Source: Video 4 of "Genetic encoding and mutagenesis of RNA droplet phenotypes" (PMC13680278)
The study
A cell-free system with no living cells. T7 RNA polymerase transcribes a DNA template into RNA that folds into four-armed "nanostars". These stick together through kissing loops and form liquid droplets. The authors alter the DNA template and examine how the droplets look and behave.

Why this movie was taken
It shows "Mut" droplets, made from a pool of templates mutated by PCR. RNA-poor pockets inside a droplet are called vacuoles in the paper. Bright field was used because its large depth of field makes vacuoles easier to follow than in confocal sections. It is a single grey-scale panel; no colour or fluorescent marker is shown. The printed clock runs from 41:00:00 to 63:20:00 (h:min:s), presumably counted from the start of transcription. The 68 frames imply one every 20 min. Transcription samples in this study are kept at 37 °C in a sealed chamber. Scale bar 50 µm.

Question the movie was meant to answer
How do the droplets and the vacuoles inside them behave over many hours, and do they keep their number, size, shape and position?

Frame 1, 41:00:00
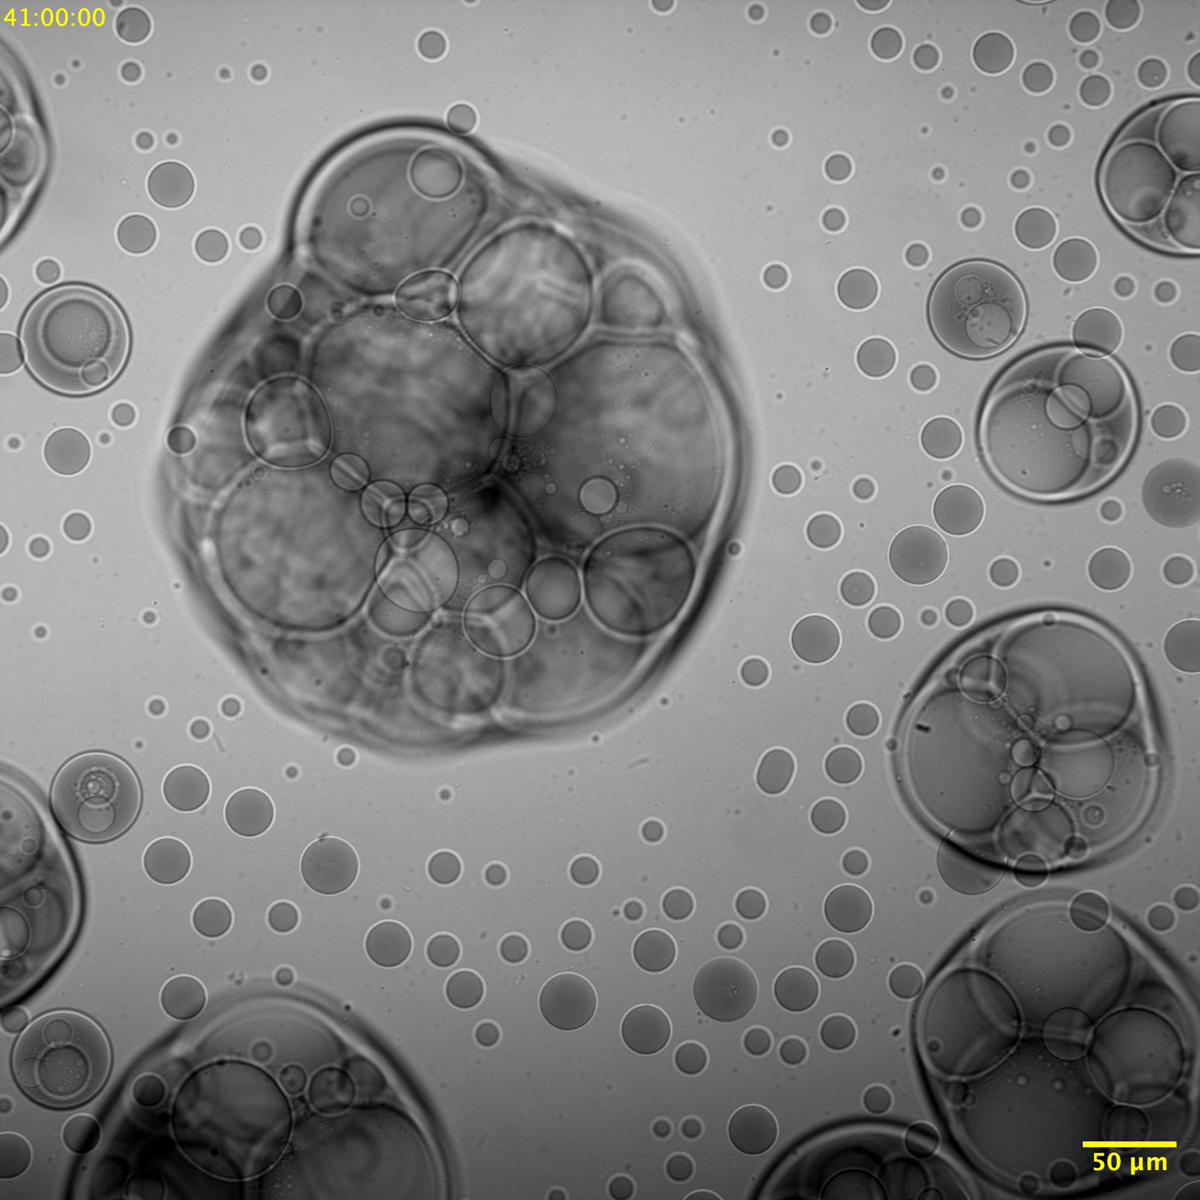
The system is a cell-free condensate made by transcription: T7 RNA polymerase copies the DNA templates into RNA, the strands fold into four-armed nanostars, and kissing loops at the arm tips pair reversibly, gathering them into an RNA-rich liquid beside a dilute solution. Because this template pool was mutated by PCR, the droplets probably mix intact nanostars with variants whose loops or arms bind less well, which could alter cohesion, viscosity and surface tension. The movie tests whether the vacuoles, RNA-poor pockets enclosed by the RNA liquid, persist, merge, grow or escape.

At 41 h the RNA has already separated into two populations. Many small droplets, roughly 10–30 µm across, are round and mostly lack visible vacuoles, as expected for liquid shaped by surface tension. Mid-sized droplets hold a few vacuoles, and the largest, about 300 µm wide, is foam-like: vacuoles up to about 120 µm press together, leaving RNA as thin walls between them, and one bulges the droplet's outline. Vacuole load therefore rises with droplet size. In the study's confocal movies, Mut vacuoles appear as tiny holes inside already coalesced droplets from about 4 h and then enlarge, while unmutated droplets stay free of them; so these vacuoles probably arose in place, and fusion later pooled them. Bright field superimposes depths, so some apparently nested or overlapping circles may lie at different heights.

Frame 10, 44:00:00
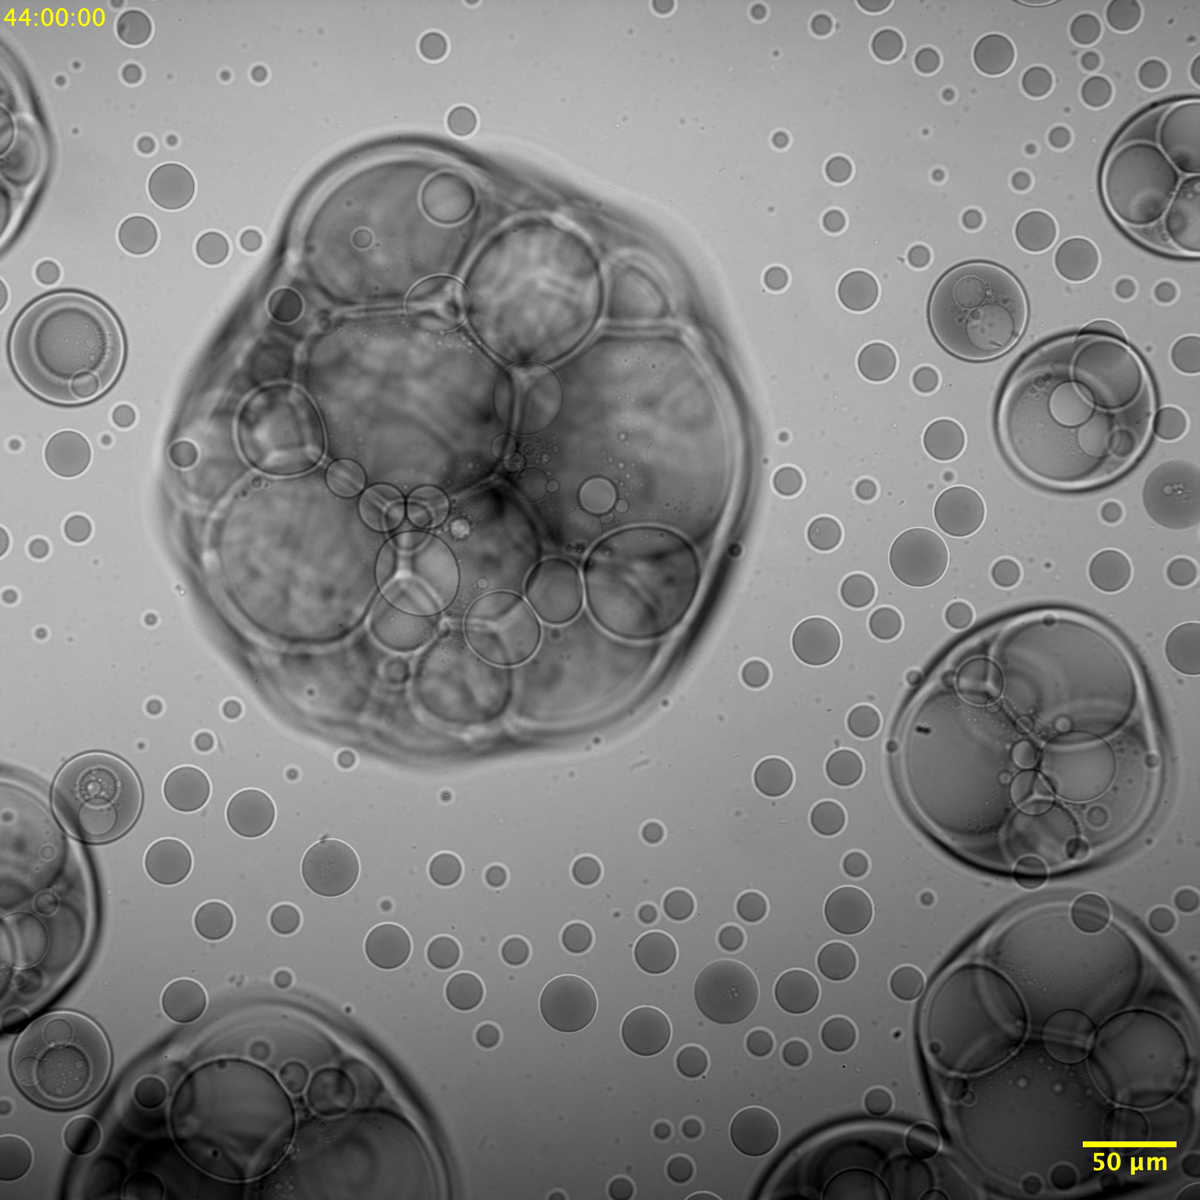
The RNA phase is still behaving as a slow liquid: surface tension is smoothing droplets, and small ones are fusing into larger ones. In the largest droplet, the shoulder over the bulging vacuole sinks gradually and its junction with the body fills out. Its right-hand margin advances about 5 µm and its projected area grows by about 2%, so the foam may also be swelling or flattening. The vacuoles stay separate and keep nearly the same neighbours, so the RNA walls resist rupture even as they deform, probably because breaking and re-forming kissing loops let nanostars flow without letting the film drain.

A small elongated droplet rounds up by 41:20, probably finishing an earlier fusion; viscous relaxation is expected to be faster in smaller droplets. A vacuole-free droplet beneath the large vacuolated droplet at right becomes a bump on its host and sinks in by about 42:40, so this absorption is visible. Another, at the left edge, disappears against a droplet with one large vacuole by 42:20; the host shifts a few micrometres toward it and is slightly wider, without an obvious new vacuole. The right-edge vacuolated droplet moves between 43:40 and 44:00 and its vacuoles rearrange. Isolated small droplets hardly change, giving no sign of strong coarsening by RNA exchange.

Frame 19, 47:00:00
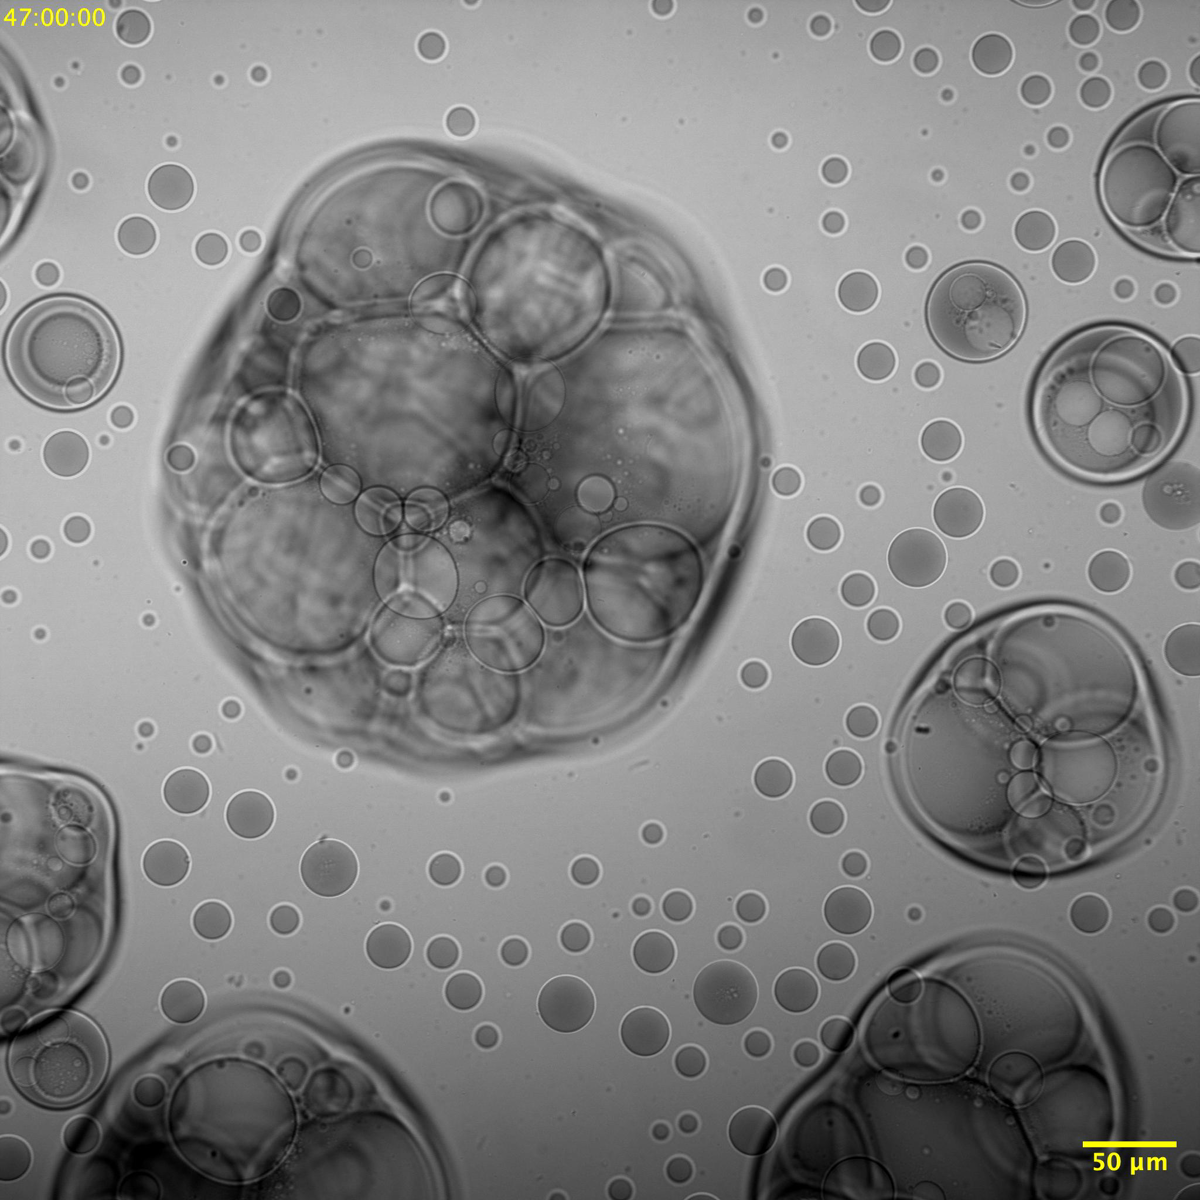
Large droplets are now fusing, but their vacuoles are not. At bottom right, the film between two foam-like droplets gives way: between about 44:20 and 45:00 their deep notch becomes a smooth slope, and later reshaping is slower. Surface tension probably opens the neck quickly, while viscous RNA and crowded vacuoles slow the rounding. The vacuoles shift toward the partner yet stay separate.

At the left edge, a 50 µm droplet shares one outline with a larger one by about 45:20; its knob sinks into a shoulder, and its vacuoles appear intact inside the host. Fusion thus pools vacuoles, which supports it as one source of the heavy load in large droplets. The right-edge vacuolated droplet keeps drifting and probably absorbs a small vacuole-free neighbour between 45:00 and 45:40.

A small droplet overlapping the bottom-right pair stays put, unfused, as the pair withdraws, so it lay at another height; overlap alone is therefore no proof of contact. The largest droplet keeps smoothing and its projected area grows by another 2–3% with its vacuole arrangement preserved, which favours slow swelling or flattening.

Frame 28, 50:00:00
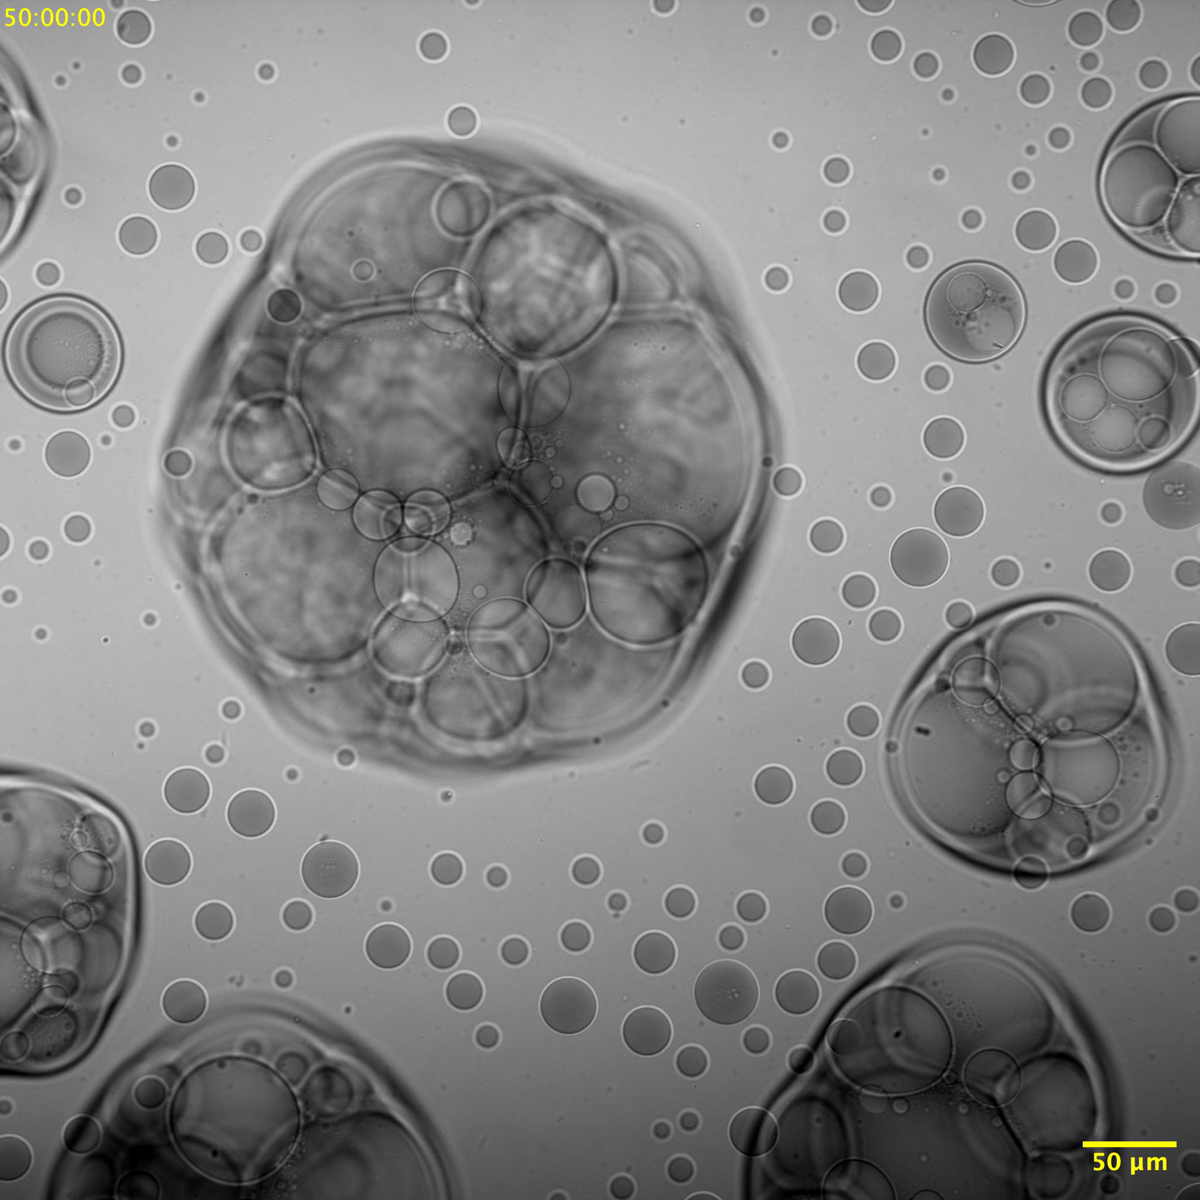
The RNA phase merges again, and the incoming vacuoles stay separate, this time at the lower left edge. A droplet about 55 µm wide, holding one large speckled vacuole, overlaps its foam-like neighbour until at least 48:00. By 48:20 they share one outline with a notch; the notch is shallow by 49:00 and smoothed away by 49:40. The long overlap may mean a slowly draining film or simply different heights, but once a neck forms, surface tension reshapes the pair within about an hour. The incoming vacuole becomes oval inside the host, probably squeezed by flow and crowding. The host's far flank advances about 10 µm.

In the largest droplet, two small vacuoles of roughly 15 µm beside the central one become a single oval between 49:40 and 50:00. This is the first clear vacuole merger: the thin RNA wall between them has evidently failed, so internal walls can rupture without any change outside. The larger vacuoles keep their neighbours, and the droplet widens by only a few micrometres.

The bottom-right droplet's vacuoles shift with it as it keeps settling after its earlier fusion, and the right-edge vacuolated droplet drifts with its vacuoles in much the same order. Isolated droplets barely change, so coarsening still proceeds mainly by contact.

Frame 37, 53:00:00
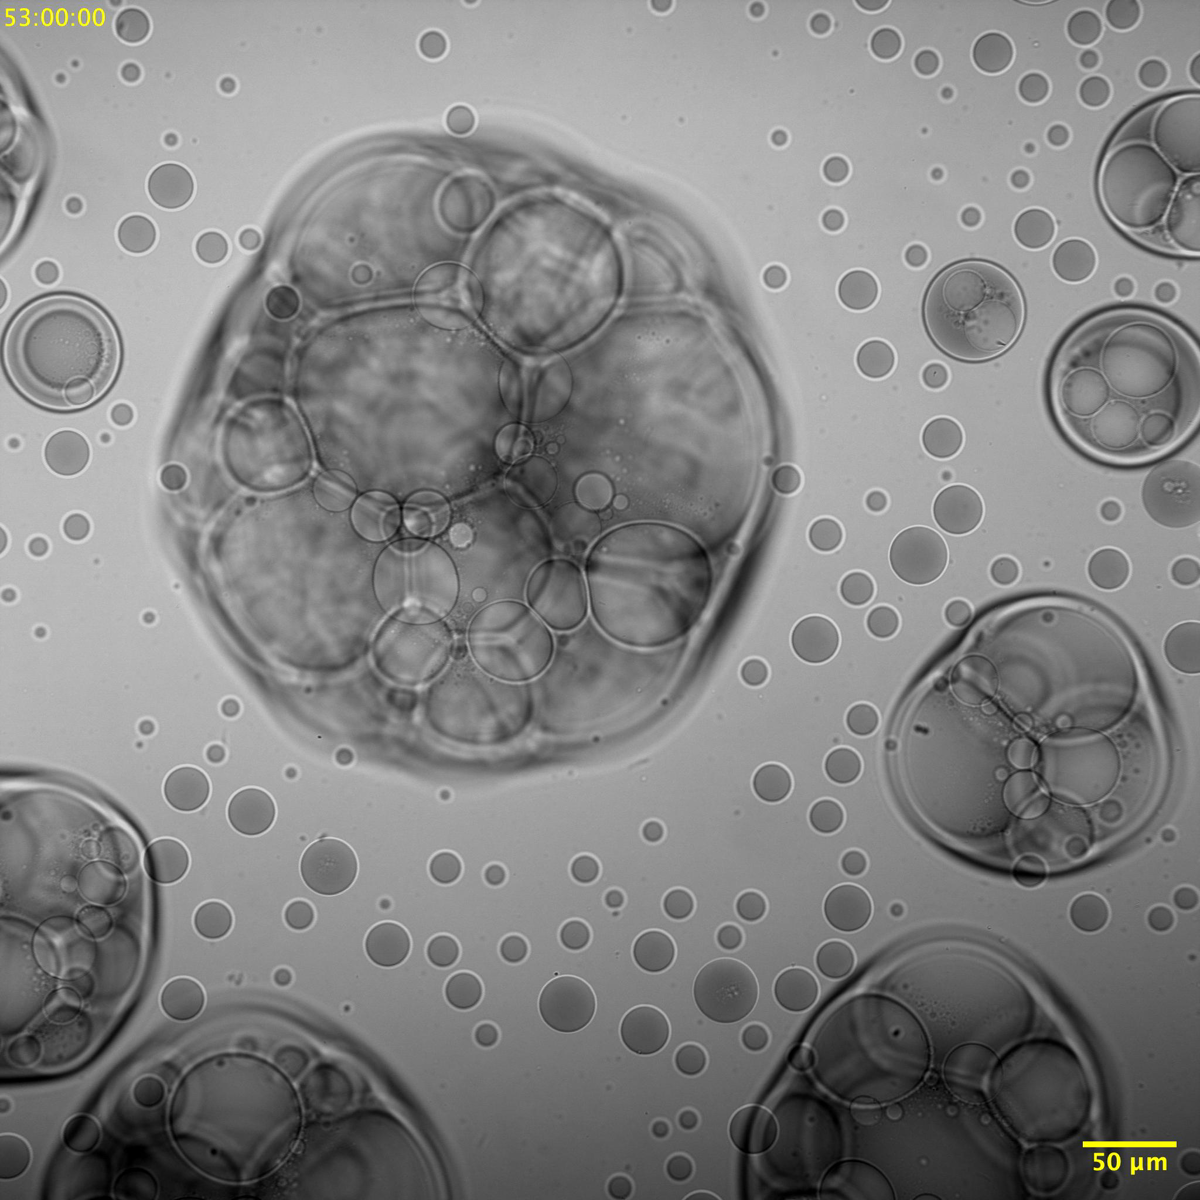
The vacuolated droplets keep slowly expanding and rearranging, and no droplet fusion is obvious. The largest droplet spreads by several micrometres, mainly at its upper and right-hand margins, gaining about 3% in projected area over 3 h, and the round vacuole beneath the upper surface widens slightly. It visibly takes in no partner, and neighbouring isolated droplets keep their spacing and do not grow, so a change of magnification is unlikely. This favours slow vacuole swelling, perhaps as trapped solutes draw in water through the RNA walls, although flattening of the droplet under its own weight could also widen its projected outline. In enzyme-treated DNA nanostar droplets, solutes trapped in vacuoles do swell both vacuole and droplet [PMC10275875].

The main walls stretch without rupturing, and even the chain of small vacuoles between the larger ones persists. Near the centre, the newly merged vacuole rounds up to about 19 µm, and between 51:00 and 51:20 a vacuole about 7 µm wide merges into a 26 µm one, its bump on the common outline then smoothing away. Small walls thus fail occasionally while large ones hold.

At the left edge, the foam-like droplet advances its flank about 10 µm, carrying its vacuoles along, until its outline overlaps a small droplet that stays intact, either at another height or behind an undrained film. In the bottom-right droplet, vacuoles shift sideways by roughly 10 µm yet remain separate.

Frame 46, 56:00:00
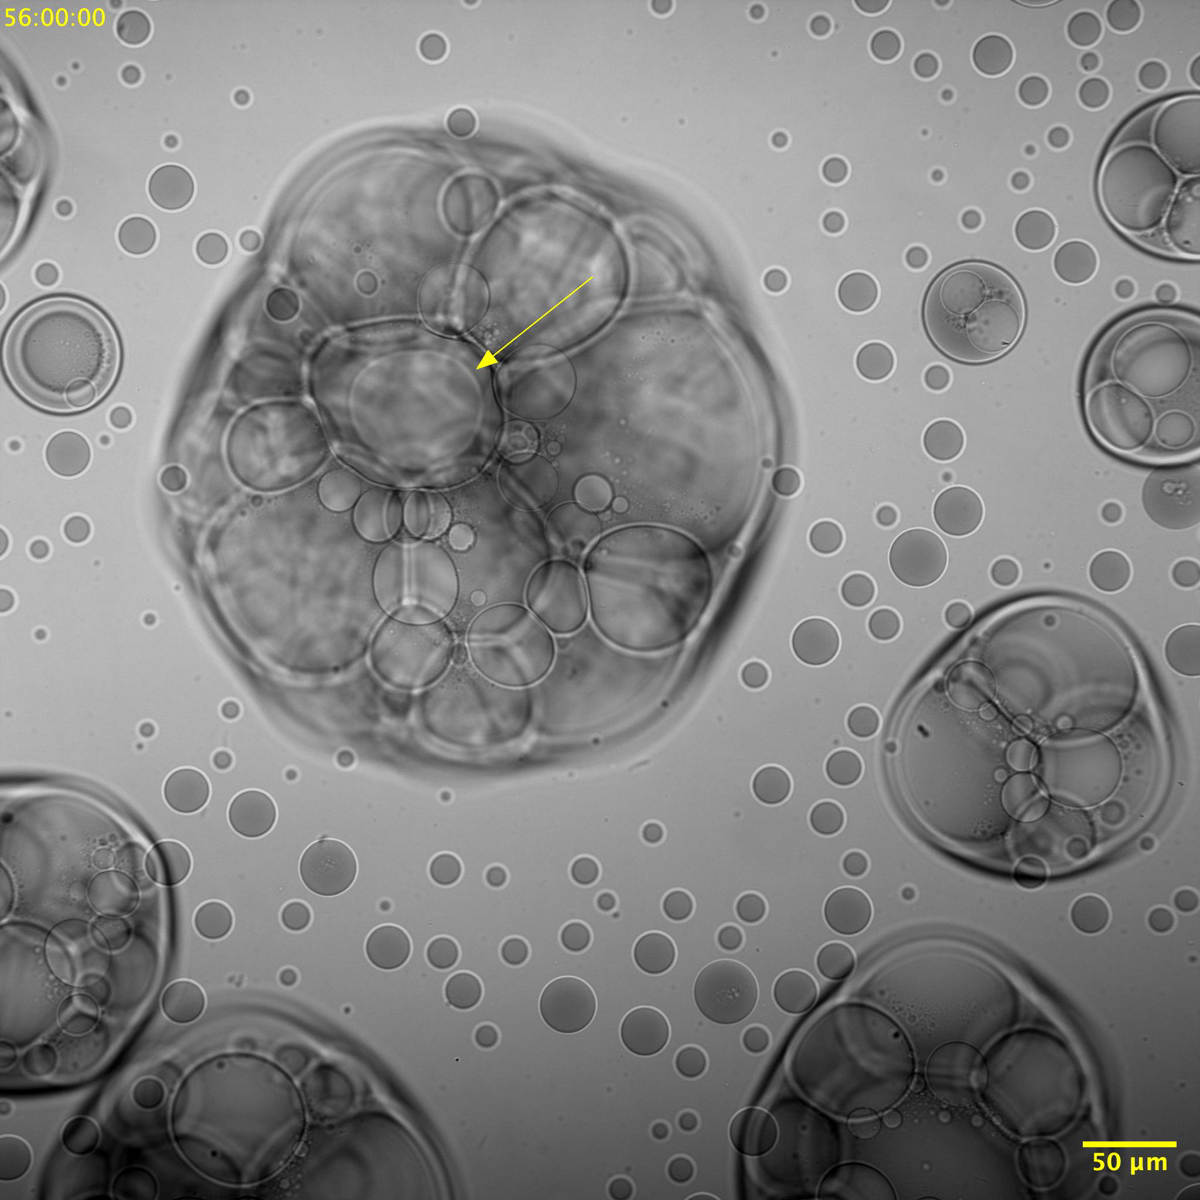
The largest droplet is now probably losing a vacuole to the outside: the RNA film capping its central vacuole appears to have ruptured. A faint ring about 30 µm wide appears within that vacuole at 55:40. By 56:00 the ring is about 70 µm wide, while the vacuole has shrunk from about 120 µm to 90–110 µm across. In the same 20 min the droplet's projected area, which had been rising steadily, falls by about 1.5%. An opening pore would explain all three: surface tension retracts the film's rim while RNA-poor fluid drains into the surrounding solution. The study describes the video as a fusion involving a large vacuole; if this is the event meant, the film could instead have separated it from a vacuole above or below, but that would not easily explain the loss of area.

The neighbouring walls move inward and nearby small vacuoles shift without visibly merging. Slow swelling may have thinned the cap until it failed.

In the right-edge droplet, two vacuoles of roughly 30 µm merge: touching at 54:00, they form a dumbbell at 54:20 and a smooth oval by about 55:00, as surface tension widens the neck. This precedes the collapse in a separate droplet, so walls can fail independently. The foam-like droplet at left advances a little further, while isolated droplets barely change.

